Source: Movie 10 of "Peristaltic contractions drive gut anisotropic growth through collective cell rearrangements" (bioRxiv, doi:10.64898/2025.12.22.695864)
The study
The authors culture pieces of caecum, a paired straight gut tube, from embryonic day 10 chicken embryos, change their contractile activity with drugs or with light-activated channelrhodopsin (ChR2), and measure growth and smooth muscle cell behaviour.

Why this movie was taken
It shows fragments without channelrhodopsin, the controls for the optogenetic experiments. All are non-electroporated P2 fragments (second most proximal of eight caecal pieces), labelled ChR(-). Upper row: four fragments in DMSO (vehicle). Lower row: four in Ani9, an inhibitor of the Ca2+-activated Cl- channel Ano1/TMEM16A. The rows are from separate dishes, divided by a white line. Red is probably the red (590 nm) working light, not a fluorescent marker. Blue light (470 nm) is given at 120-s intervals, each time as a 2-s train of 100-ms pulses at 5 Hz; "Blue light" is printed in some frames. The other words are author annotations. Images were taken every 1 s; the printed clock runs from 00 min 00 s to 06 min 08 s. No scale bar.

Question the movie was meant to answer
How do fragments without channelrhodopsin move in DMSO and in Ani9, and does their movement bear any relation to the blue-light pulses?

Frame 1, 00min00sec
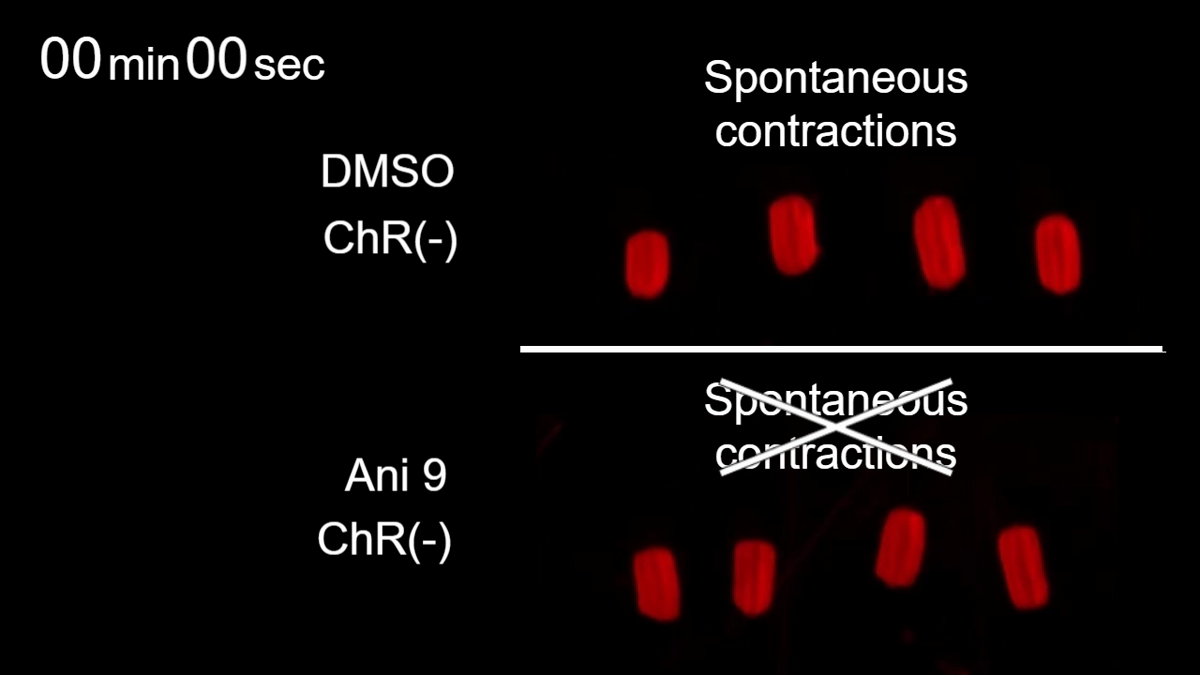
Each of these eight short tubes is a living piece of E10 caecum, with an inner epithelium around a lumen and an outer wall of mesenchyme that contains differentiating smooth muscle. From work on other guts, rhythmic contraction starts when Ca2+ released inside pacemaker cells (the interstitial cells of Cajal in mature gut) opens Ano1. Cl- then leaves the cell and depolarises it, and the depolarisation spreads to coupled smooth muscle. Voltage-gated Ca2+ channels open there, and Ca2+-calmodulin activates myosin light-chain kinase, so the muscle shortens. Whether Ano1 acts in interstitial cells or in the muscle itself at this age cannot be told from this movie.

Ani9 should break this chain at the Ano1 step, while DMSO leaves it intact. Because no fragment carries channelrhodopsin, blue light has no introduced channel to open, so any movement locked to a pulse would point to native light sensitivity, heating or an artefact.

At time zero no pulse is marked. All fragments in both dishes are intact, straight and similarly proportioned, with lengthwise bands that probably mark the wall and lumen, so Ani9 has caused no obvious collapse. The "spontaneous contractions" labels, crossed out for Ani9, are the authors' statement; one still frame cannot show whether any muscle is contracting.

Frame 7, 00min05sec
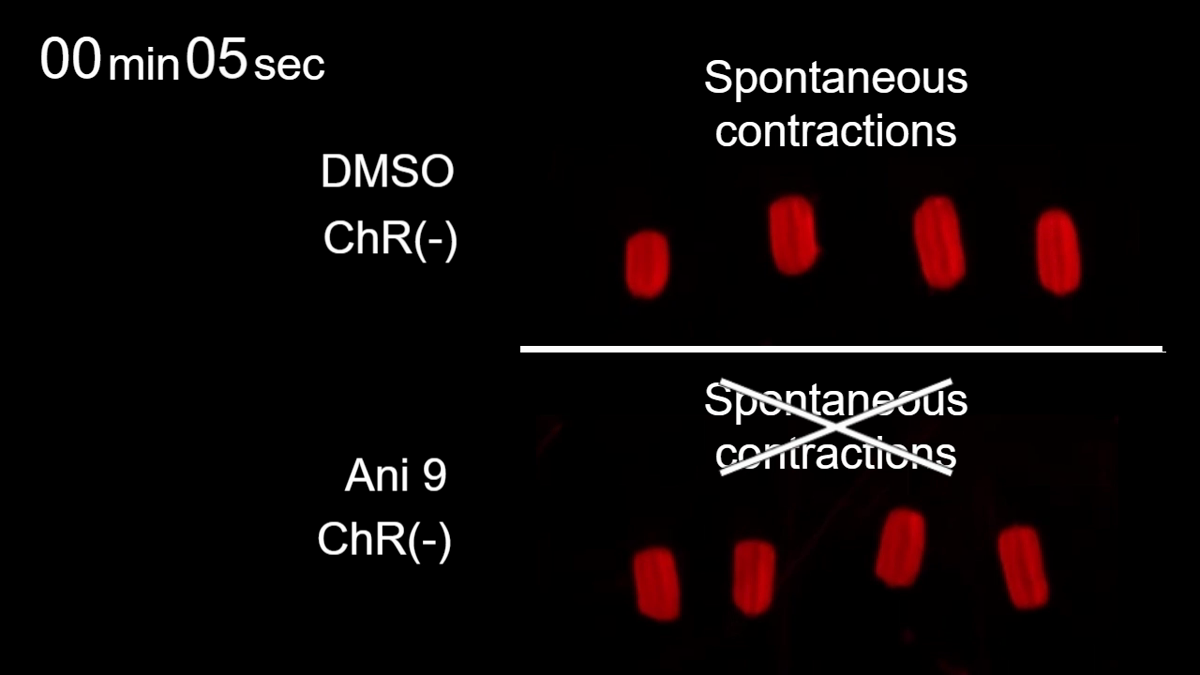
One DMSO fragment has probably begun a spontaneous contraction of its circular smooth muscle. The fragment at the right-hand end of the row holds its shape for about three seconds. At 4 s the end facing away from the Ani9 dish begins to taper, and by 5 s the whole tube is slightly longer, by somewhat under a tenth, while its opposite end barely moves. Lengthening fits a ring-like squeeze: soft tissue keeps nearly constant volume, so muscle shortening around the circumference pushes material along the axis. In embryonic chick gut at about this age, the differentiated muscle is mainly circular. Relaxation from an earlier lengthwise shortening, or a slight tilt, could look similar.

No light pulse is marked, so the trigger is probably internal. The other three DMSO fragments stay still, which suggests that each isolated piece keeps its own timing. The Ani9 fragments do not visibly move either, but five seconds is too short to separate block from rest between beats.

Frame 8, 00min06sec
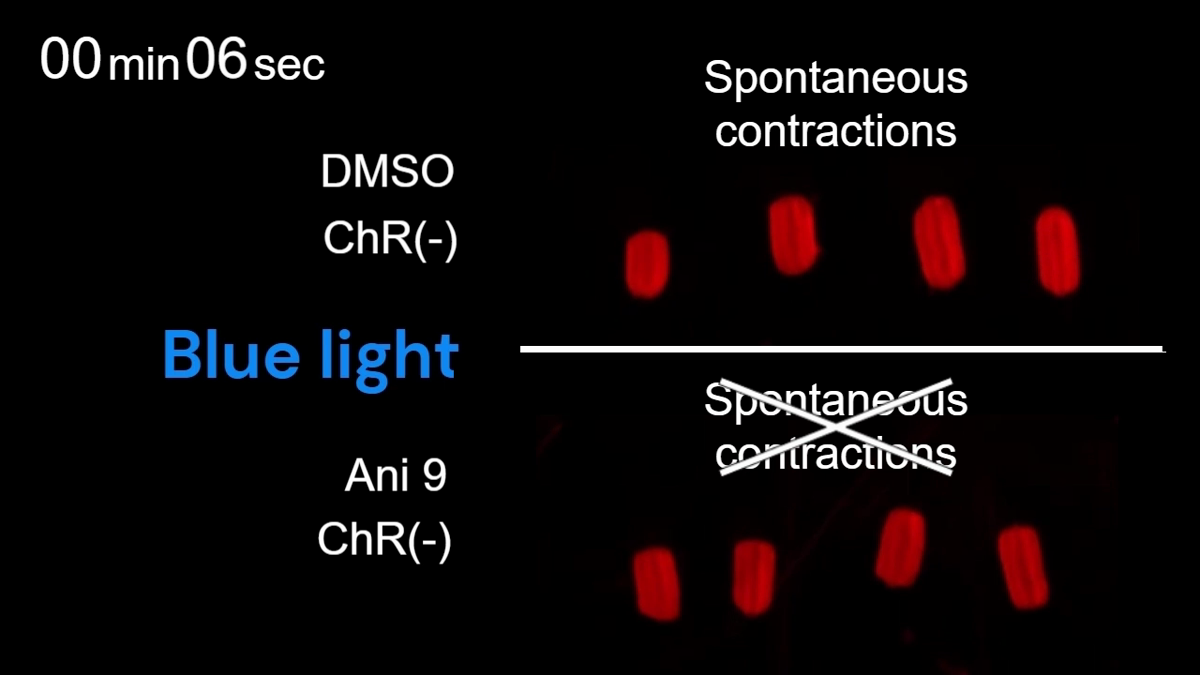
The right-hand DMSO fragment carries on with the squeeze it began before the light. As the first "Blue light" label appears it lengthens from about 8 to 12% beyond rest, almost all of it by the end away from the Ani9 dish pushing out. Because this started about two seconds before the label, the pulse is unlikely to have triggered it. That supports an internal origin, most likely the tissue's own pacemaking, and the overlap with the light looks like chance.

None of the other seven fragments visibly changes shape. In muscle carrying ChR2, blue light would open a cation channel, depolarise the membrane and admit Ca2+ through voltage-gated channels. These cells have no such introduced channel, so no light-driven depolarisation is expected. One frame is too early to exclude a response, though: smooth muscle often takes a second or more to go from Ca2+ entry through myosin phosphorylation to visible shortening. The next several seconds, especially in the quiet Ani9 fragments, are the real test.

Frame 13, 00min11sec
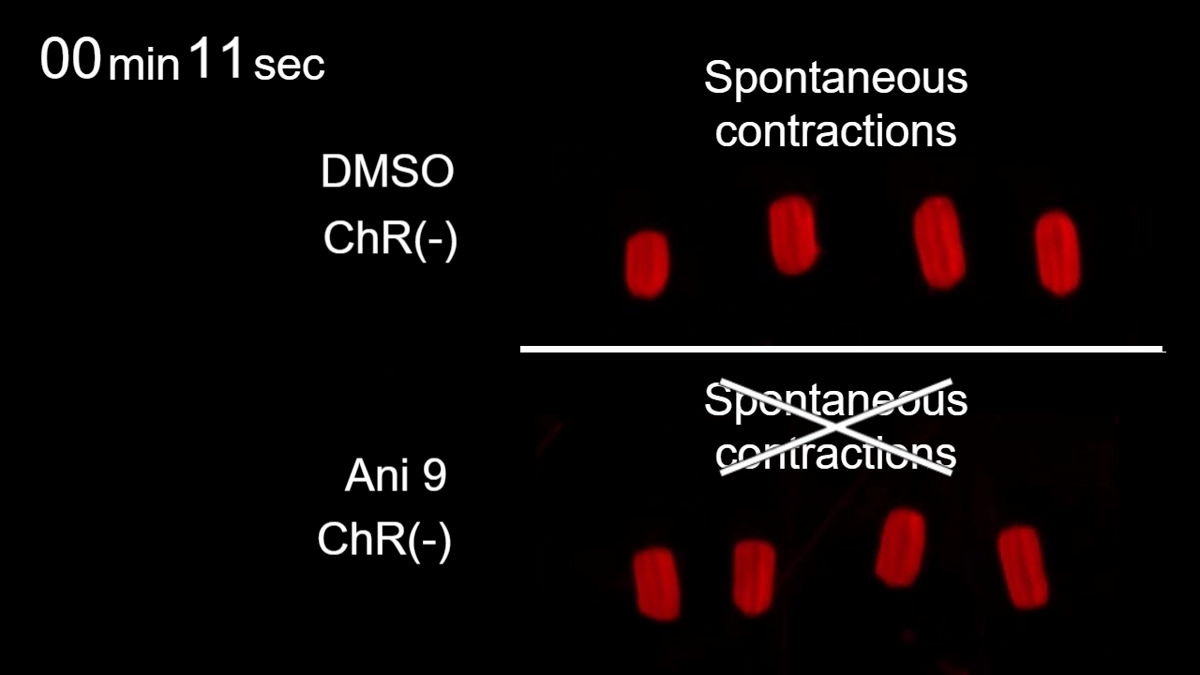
The right-hand DMSO fragment finishes a small peristaltic wave and is already relaxing. Narrowing starts at the end away from the Ani9 dish at about 4 s and reaches the opposite end by about 8 s, so the squeeze travels along the tube, as expected when depolarisation passes through coupled muscle. The tube is longest at 7 s, about 13% over rest, and has lost half of that by 11 s as the pushed-out end draws back. This supports a brief circular squeeze rather than recovery from an earlier lengthwise shortening. In smooth muscle generally, Ca2+ is pumped back into stores and out of the cell, phosphatase removes phosphate from myosin, and the stretched tissue recoils.

The other three DMSO fragments and all four Ani9 fragments keep their shape from the first "Blue light" label until after it disappears. The label stays for five seconds, longer than the stated 2-s train, so the pulse's exact timing is uncertain. Still, blue light evoked no visible contraction in these seven, as expected without channelrhodopsin. The Ani9 stillness fits loss of pacemaking, but three DMSO fragments are equally still, so a longer record is needed.

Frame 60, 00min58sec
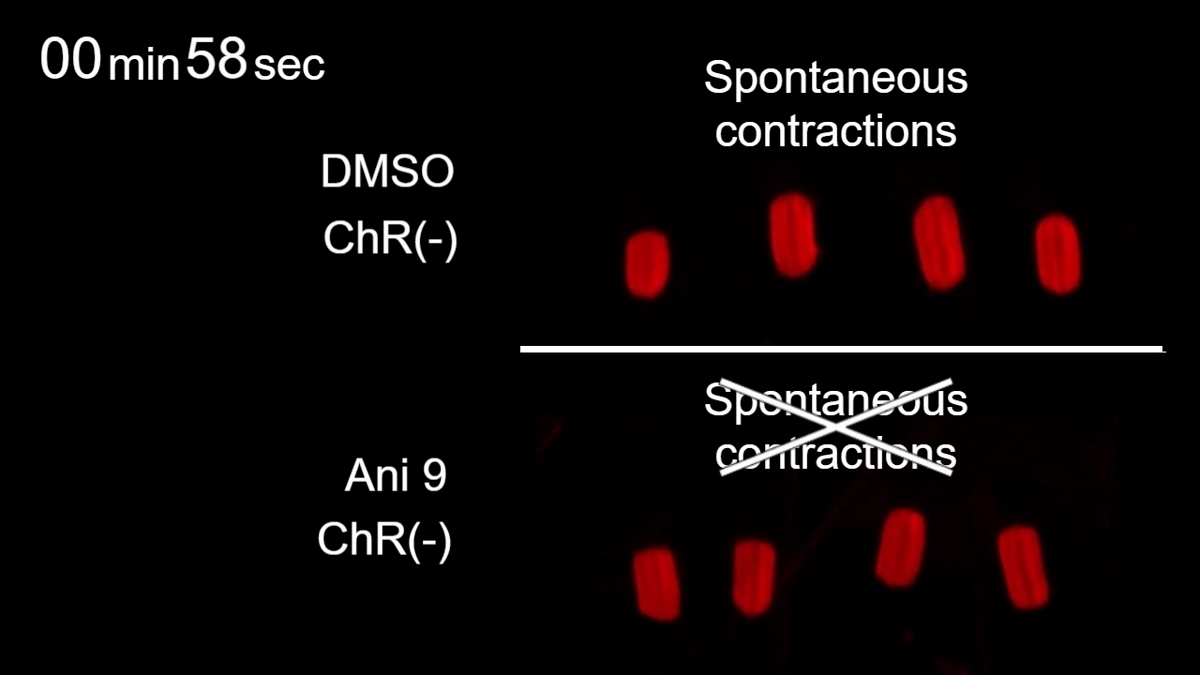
Two more DMSO fragments now contract, each at its own time and from its own end. The second from the left beats three times, being longest at 16, 26 and 52 s, each time 11 to 13% over rest. The third beats once, at 33 s, by about 12%. In both, the narrowing moves along the tube in roughly five seconds, so each beat is a miniature peristaltic wave. It starts at the end away from the Ani9 dish in the second fragment and at the end facing that dish in the third, as if each piece has a leading pacemaker site at one end. In older embryonic chick gut, circular squeezing likewise stretches the wall lengthwise (PMC8206791).

No light is marked at these moments. The second fragment's first beat starts at about 13 s, some seven seconds after the label appeared, and its later ones have no pulse near them, so the drive is most likely internal. Its second beat comes only 10 s after the first, before the tube has fully recoiled, and adds less new lengthening. The right-hand fragment finishes shortening and then rests.

The earlier stillness of these two was therefore rest between beats. The left-hand DMSO fragment still shows no beat. All four Ani9 fragments hold their shape at every second of this interval, which strengthens the case that Ano1 is needed to start contractions.

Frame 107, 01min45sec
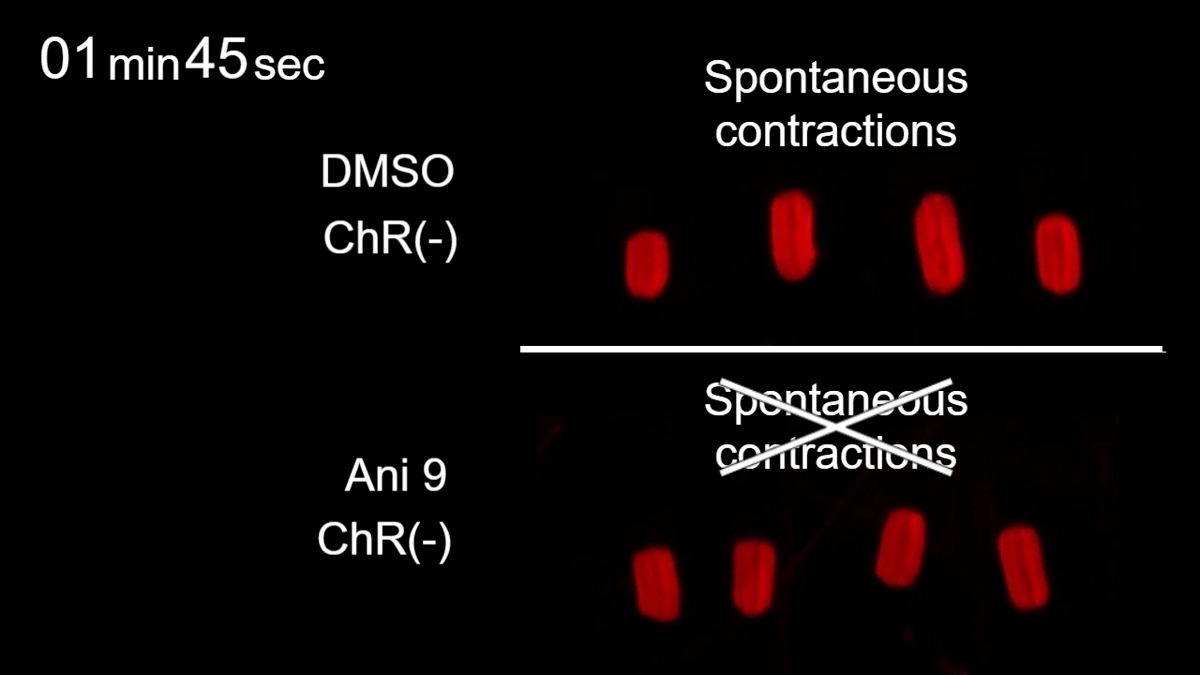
Three of the four DMSO fragments keep beating in the dark gap between pulses, as circular squeezes that travel along the tube. The second from the left beats at 65 s, 13 s after its last, rests from about 75 to 99 s, then is about 13% longer and slimmer at 103 s. The right-hand fragment repeats its extension away from the Ani9 dish at 75 s and has mostly recoiled by 81 s. The third is longest, by about 11%, at 103 s.

The second fragment fires in close pairs separated by longer rests, so its pacemaker is not strictly periodic at this age. The right-hand and third fragments each wait about 70 s between beats, with none in between. The second and third start within about a second of each other at 100 s, but their waves run in opposite directions, so each has its own starting site. Chance is the likeliest reason, since their earlier beats did not match.

The left-hand DMSO fragment and all four Ani9 fragments stay still. That quiet DMSO piece shows stillness alone does not prove Ano1 block, though four out of four favours it.

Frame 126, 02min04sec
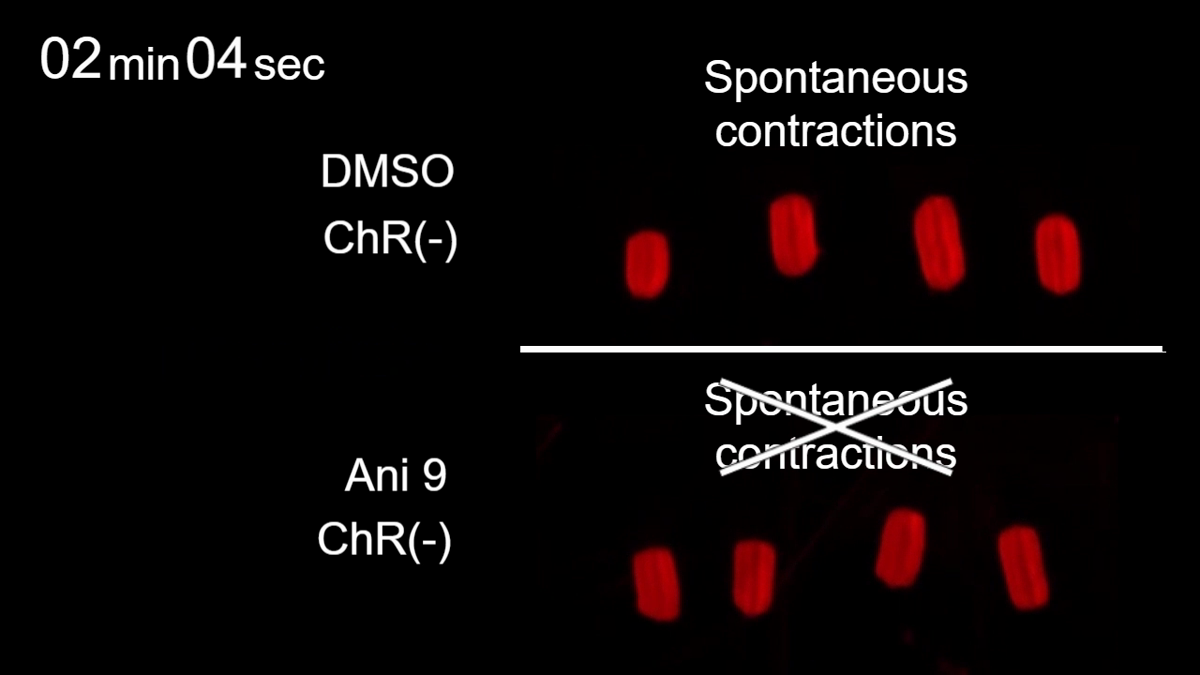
The smooth muscle in the second and third DMSO fragments is relaxing after the squeezes seen at 105 s. Both tubes shorten by roughly a tenth or slightly less, mostly by about 111 s, then barely change through 124 s. The second fragment also looks a little broader as it shortens. This quick-then-slow return fits passive recoil of the wall as Ca2+ falls and myosin is dephosphorylated, though the movie reports neither directly. The two fragments relax together because they happened to beat together. Their separate earlier timing still argues against a shared trigger.

The right-hand DMSO fragment shows no new beat, so it is probably resting between contractions. The left-hand one and all four Ani9 fragments also hold their shape. These views are only about three seconds apart, so a missed beat is less likely than before.

No light is marked yet. With the next pulse due at about 126 s, all eight fragments are near rest, a useful baseline for spotting a light-locked movement.

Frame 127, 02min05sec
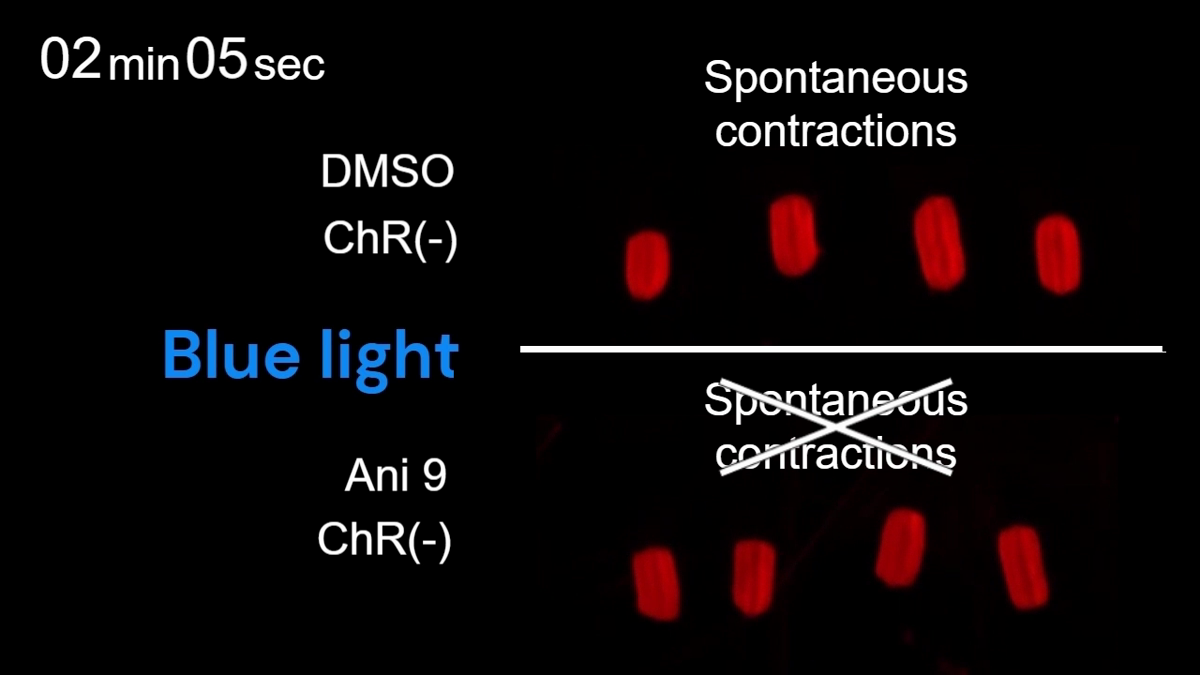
The left-hand DMSO fragment, still until now, is just starting to move as the second "Blue light" label appears. Its end facing the Ani9 dish bulges out very slightly, making the tube about 1% longer than its steady resting length. This is small but several times its earlier frame-to-frame variation, so its circular muscle may be beginning to squeeze at that end. A start in the label's first frame leaves two readings: an internal beat already under way, or a light response if the label lags the pulse slightly. The authors' channelrhodopsin fragments (Movie 11) begin to move anywhere from the label's first frame to about three seconds after, so label timing alone cannot decide.

The other seven fragments do not visibly change. One second is too short to rule out a response there, because smooth muscle may need longer to turn Ca2+ entry into visible shortening. This pulse is a cleaner test than the first for the right-hand fragment, which is now between beats; if its roughly 70-s spacing holds, its own pacemaker would next fire near 144 s. The second and third have settled after their last beats. The four Ani9 fragments remain the key comparison for any effect of light with pacemaking blocked.

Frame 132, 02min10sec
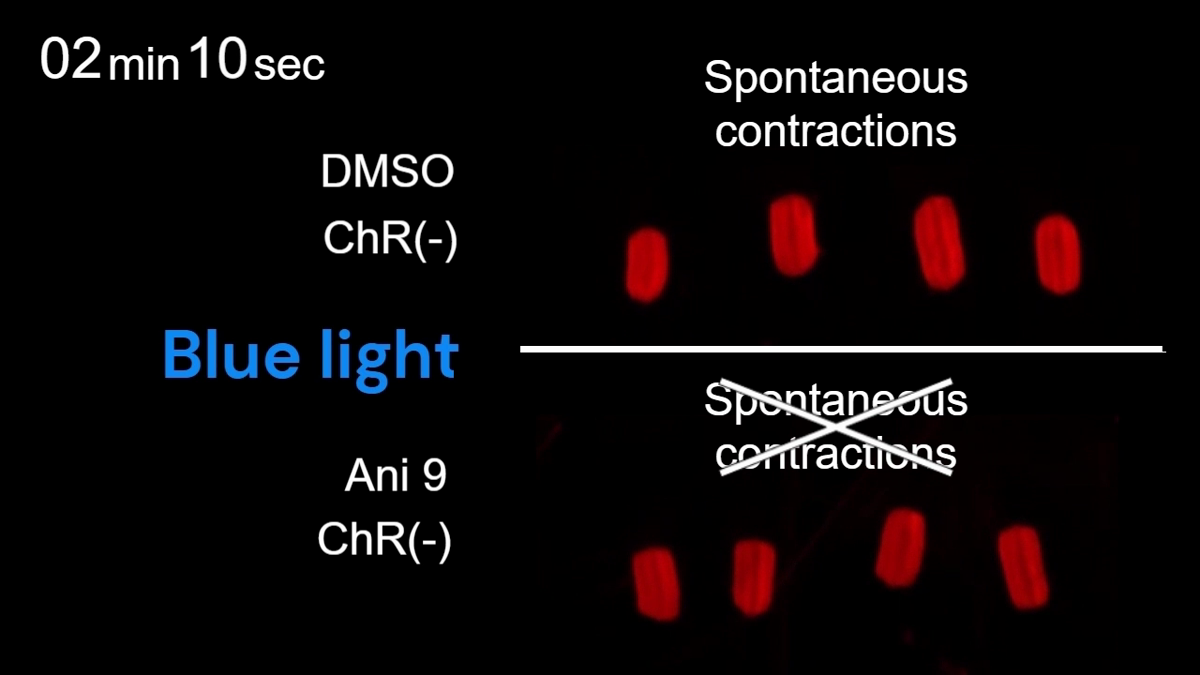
The left-hand DMSO fragment makes its first contraction. The small bulge of its end facing the Ani9 dish at 125 s grows to 7% lengthening by 126 s and 12% by 127 to 128 s, and the tube then begins to recoil, to about 9% by 130 s. Its narrowing starts at the end facing the Ani9 dish and reaches the opposite end in two to three seconds, so this is a travelling squeeze like those of its neighbours.

The onset coincides with the "Blue light" label, a pattern that would fit native light sensitivity or heating. Chance is still likelier: this fragment ignored the first pulse, and the other three DMSO fragments, given the same light, stay still. In the channelrhodopsin fragments of Movie 11, light drives 13 to 19% lengthening within a single second, faster than here. A slow pacemaker firing now would look identical, so later pulses are the better test.

This beat shows that the fragment's long quiet was rest, not inability to contract, so the Ani9 fragments' stillness could in part be slow timing too. All four stay still through this pulse, giving no sign of light-driven contraction with Ano1 inhibited.

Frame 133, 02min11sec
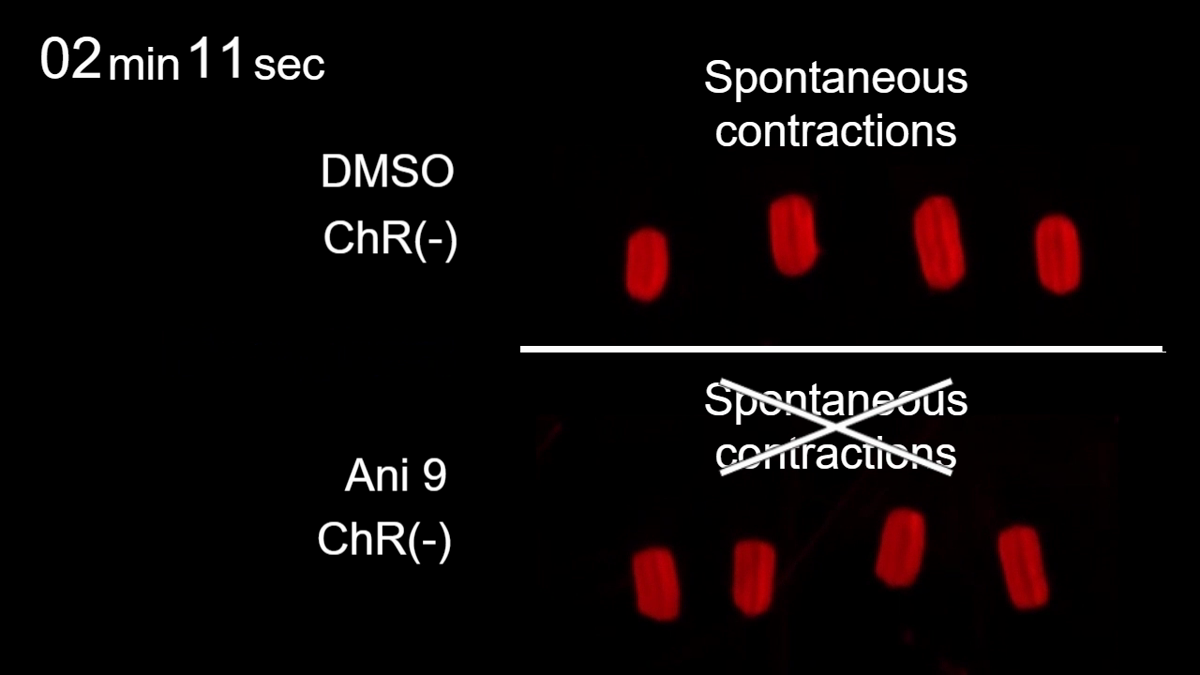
The left-hand DMSO fragment is relaxing as the second "Blue light" label disappears. It was longest at 127 to 128 s and by 131 s has given back about two fifths of that lengthening. Its squeeze has therefore lasted only a few seconds, much like the dark beats of its neighbours, which lose half their lengthening in about four seconds. The recoil fits falling Ca2+ and myosin dephosphorylation, neither of which the movie reports. Such an ordinary time course says nothing either way about whether light set off the beat.

The other three DMSO fragments and all four Ani9 fragments do not visibly change. They have now passed through a second labelled period, about six seconds long, without a detectable contraction, which strengthens the case that blue light alone does not drive this muscle when channelrhodopsin is absent. A weaker or later response is not yet excluded.

